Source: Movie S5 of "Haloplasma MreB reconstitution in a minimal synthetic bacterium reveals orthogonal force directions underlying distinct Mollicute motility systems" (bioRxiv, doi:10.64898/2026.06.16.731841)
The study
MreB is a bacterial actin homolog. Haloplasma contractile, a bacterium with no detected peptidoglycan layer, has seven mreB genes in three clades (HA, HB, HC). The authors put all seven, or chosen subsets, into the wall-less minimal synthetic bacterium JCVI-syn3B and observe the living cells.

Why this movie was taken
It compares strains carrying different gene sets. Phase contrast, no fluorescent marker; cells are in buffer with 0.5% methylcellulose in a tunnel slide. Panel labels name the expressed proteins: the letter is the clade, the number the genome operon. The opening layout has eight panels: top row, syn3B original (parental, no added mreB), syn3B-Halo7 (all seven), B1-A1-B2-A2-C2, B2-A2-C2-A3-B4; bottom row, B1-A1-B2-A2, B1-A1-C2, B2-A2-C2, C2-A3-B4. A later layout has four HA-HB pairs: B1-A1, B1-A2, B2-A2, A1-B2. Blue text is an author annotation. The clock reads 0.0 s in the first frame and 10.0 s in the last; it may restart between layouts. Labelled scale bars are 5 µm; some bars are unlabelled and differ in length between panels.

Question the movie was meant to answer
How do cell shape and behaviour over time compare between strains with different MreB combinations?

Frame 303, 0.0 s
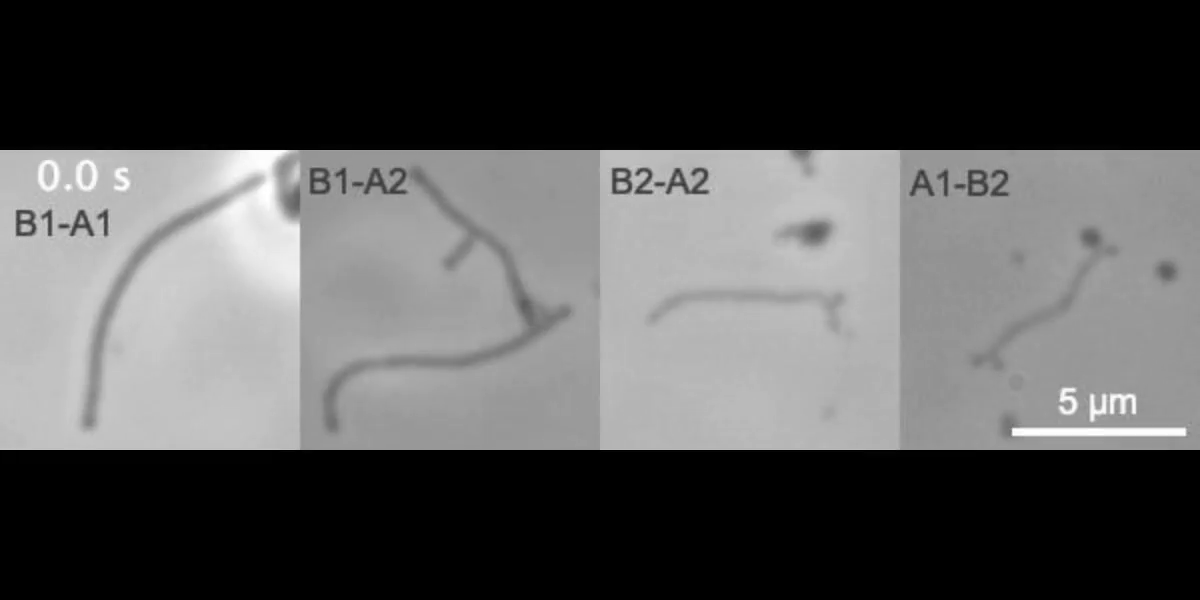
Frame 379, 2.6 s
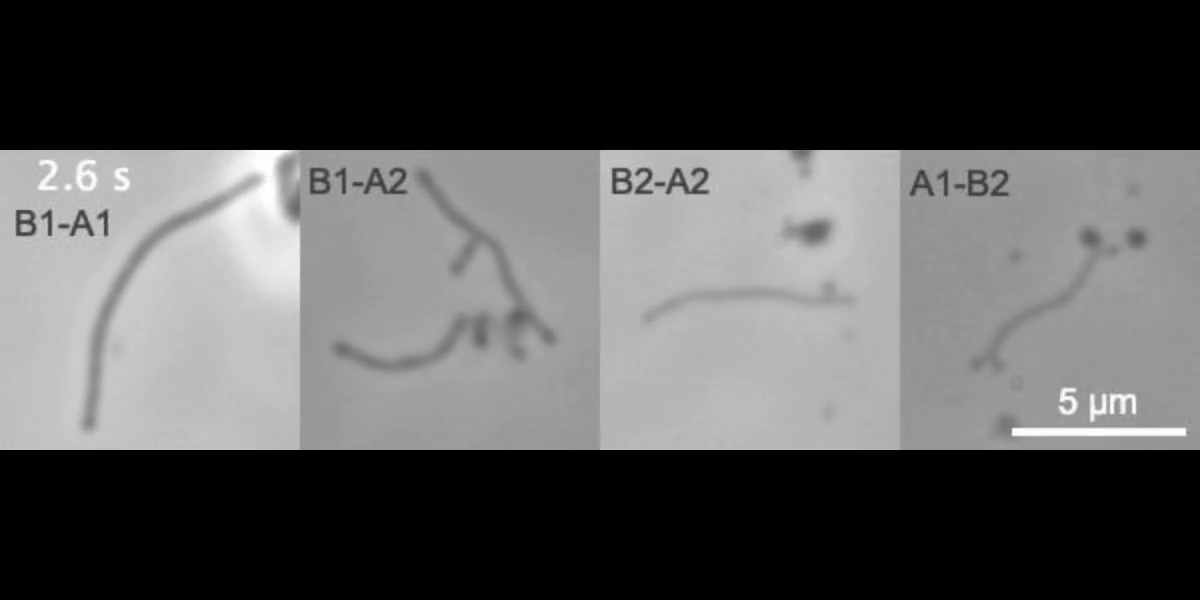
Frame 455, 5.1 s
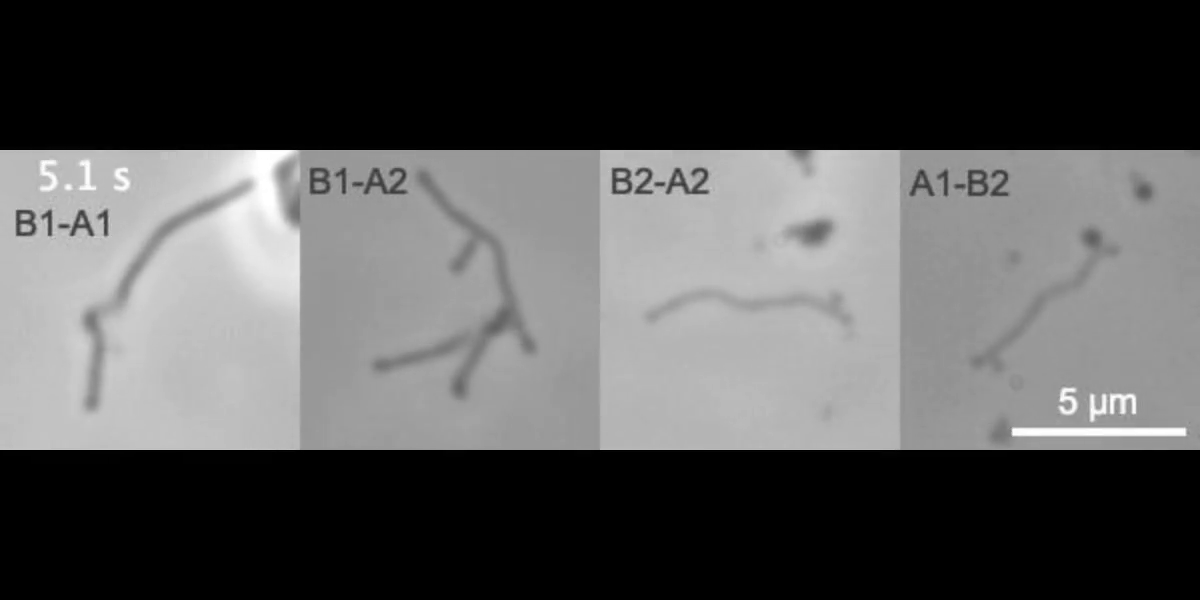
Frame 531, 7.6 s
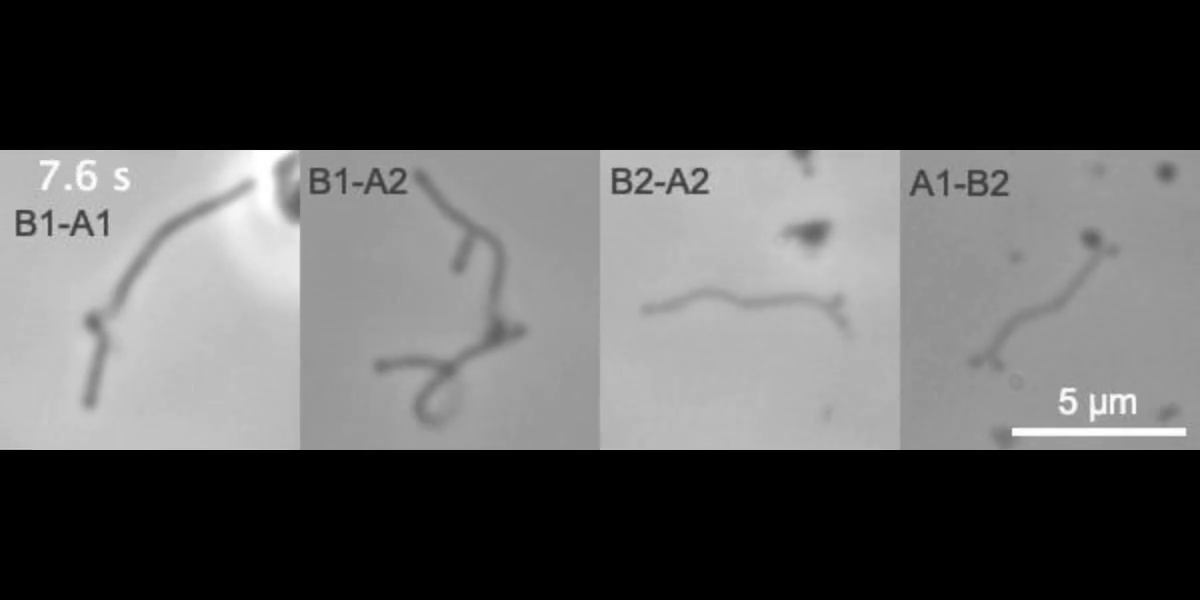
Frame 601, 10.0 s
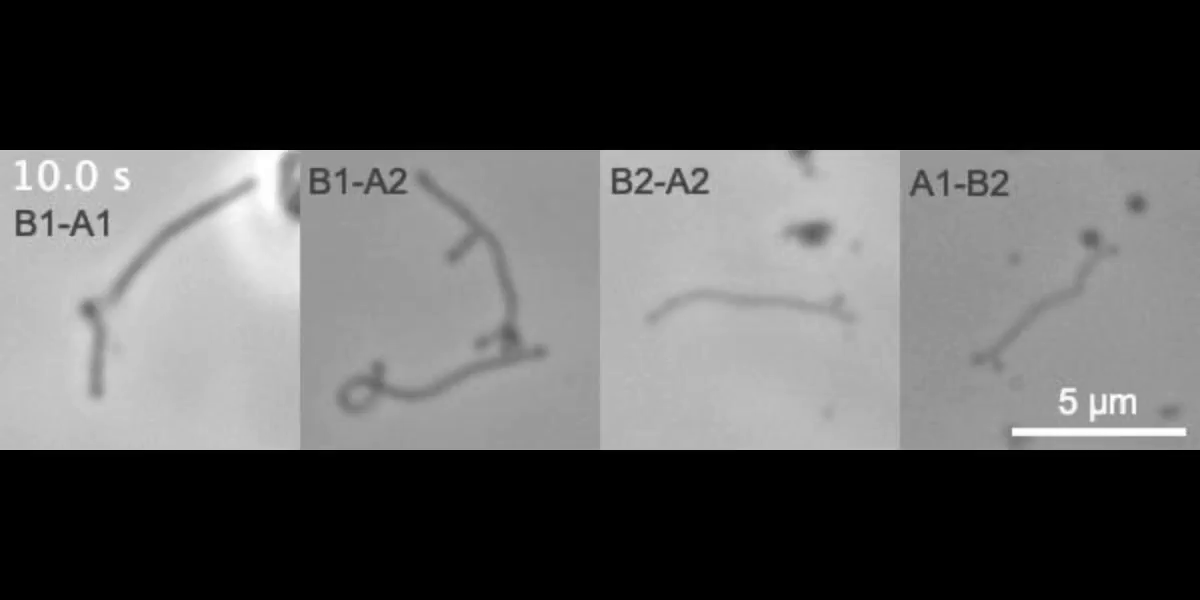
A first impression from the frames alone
One HA-HB pair takes a cell through coil, loop, folded stalk and travelling loop. Seen: a smooth arm becomes a row of close turns by 1.4-2.6 s, one round loop at 4.2 s, a narrow stalk at 5.1 s, a hook-ended stalk, and again a round loop at 7.6 s that moves toward the tip by 8.8 s. The arm behind lengthens as the tail ahead shortens. Known: twisted elastic rods exchange local coils for large loops or paired-strand folds. Inference: MreB may inject twist locally and the cell releases it by moving a loop to its free end. A coil with several turns turning into one loop suggests twist is conserved for seconds, though turns seen end-on or leaving focus could mimic this.

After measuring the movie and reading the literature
One cell loop turns, shrinks, and travels tipward
In one cell of a minimal bacterium given two actin-like proteins, an arm forms a loop that is best read as one ring seen from changing angles (coil-like, round, then stalk-like) before it tightens, moves toward the free end and nearly stalls just short of it.

The tests that would decide the twist claim, depth imaging and a rotation marker on the lower arm, cannot be run on this movie, and everything below rests on one event in one B1-A2 cell.

The cell carries one long lower arm joined to an upper arm by a dark knot with short side branches. Viewing all decoded frames confirms the order of shapes: bars near the knot, a ring at about 4.2 s, a stalk from about 4.9 s, and a ring at about 7.6 s that moves toward the free end. There is no splice or repeated frame.

The lower arm is 8.50 µm long when extended and 8.2-8.3 µm late in the movie with the loop counted, so one arm is bending. The length left for the coil, about 3 µm, gives roughly one to one and a half turns. The left bar becomes the left side of the ring; the right bar is lost from the profile for a few frames, so that link is half measured.

The stalk is better read as a ring seen from its edge. It measures 1.20-1.56 µm in eight frames; an edge-on circle predicts 1.29-1.46 and a closed hairpin 2.03-2.29 µm. Where two strands truly cross, peak darkness is 1.85 times one strand; in the stalk it is 1.15-1.2 times. Against this, an edge-on teardrop would be longer than the stalk, integrated darkness climbs to 1.3-1.6 times one strand late on, and a hairpin tilted by about 50 degrees would fit the length. A branch on the upper arm makes no full turn, but branches at the knot do reorient, so rotation at the arm base remains possible.

From 7.0 to 8.6 s the part behind the loop grows from 1.7 to 4.9 µm, the tail shortens from 2.4 to 0.8 µm, and the loop tightens from 4.25 to 2.6 µm; then it nearly stalls. About half of the lengthening behind is loop shrinkage.

The paper reports the behaviour. Loop formation and displacement are its types III and IV, B1-A2 is said to show all types and is counted in Fig. 4C, and this same cell is printed with its loop marked in Fig. 3B. Fig. 6A says continued twisting makes the loop, while the model propagates curvature. Loops or offset kinks recur in S3 and S4, and in the simulation S9; the full sequence recurs in 0 of 5 movies opened. Twist-driven coils are known in filopodia and plectonemes in cyanobacteria. What remains is the tightening and near-stall of one loop: a small lead.

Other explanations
1. Twist exchange (multi-turn coil, loop, paired-strand stalk, loop), the first reader's idea. For: branches at the junction reorient; late stalk darkness 1.3-1.6-fold; a tilted hairpin fits the length. Against: contour for about 1-1.4 turns only; stalk peak 1.15-1.2-fold where a real two-strand crossing gives 1.85-fold; upper-arm side branch makes no full turn (noisy, and it does not report on the lower arm). Twist itself untested. Probability 0.15.
2. Type V 'rolling up' that unrolls. For: B1-A2 is scored for type V. Against: coil is at the base and the free end stays straight. Probability 0.06.
3. A second cell sliding past. Against: arm 8.50 µm before, 8.2-8.3 µm after with loop; no extra free end. Probability 0.03.
4. Splice, encoding or drift. Against: no repeated frames, upper arm steady. Probability 0.01.

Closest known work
Nearest: the source preprint (opened), same cell and same loop; it does not trace loop size or the view change.
PMC12286601 (opened, passages): buckled loops twist into plectonemes in gliding cyanobacterial filaments, almost all over 400 µm; same rod mechanics, different drive and scale.
PMC8960877 (opened, passages): filopodia coil and buckle by active actin twist, shown with rotation data; eukaryotic, and the rotation test is what is missing here.
PMC9663586 (opened, passages): Spiroplasma proteins give helices and kinks in Mycoplasma capricolum.
PMC9710875 (opened; keyword passages returned only references, rest from abstract): Spiroplasma MreBs make syn3B helical and swimming.
PMC8432965 (abstract only): Spiroplasma kinks travel and rotate the body.
Left as new: tightening and near-stall of one loop, 1 event.

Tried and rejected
Counting turns before and after: about one each, so no coil-to-loop twist exchange can be shown. Two-strand stalk: rejected on length (8 frames) and on peak darkness against a crossing control (4 frames each), with z-tilt and the rise in integrated darkness as caveats. Tracking both bars into the ring: one bar only; the other is lost at 407-413. Upper-arm branch as rotation marker: no full turn, but noisy and above the junction. Hole detection finds the ring in 423-437 and 543-601 (small hits at 405-407) and misses weak rings at 529-541 that are visible by eye, so its silence there is not evidence. First threshold missed visible rings and was replaced.

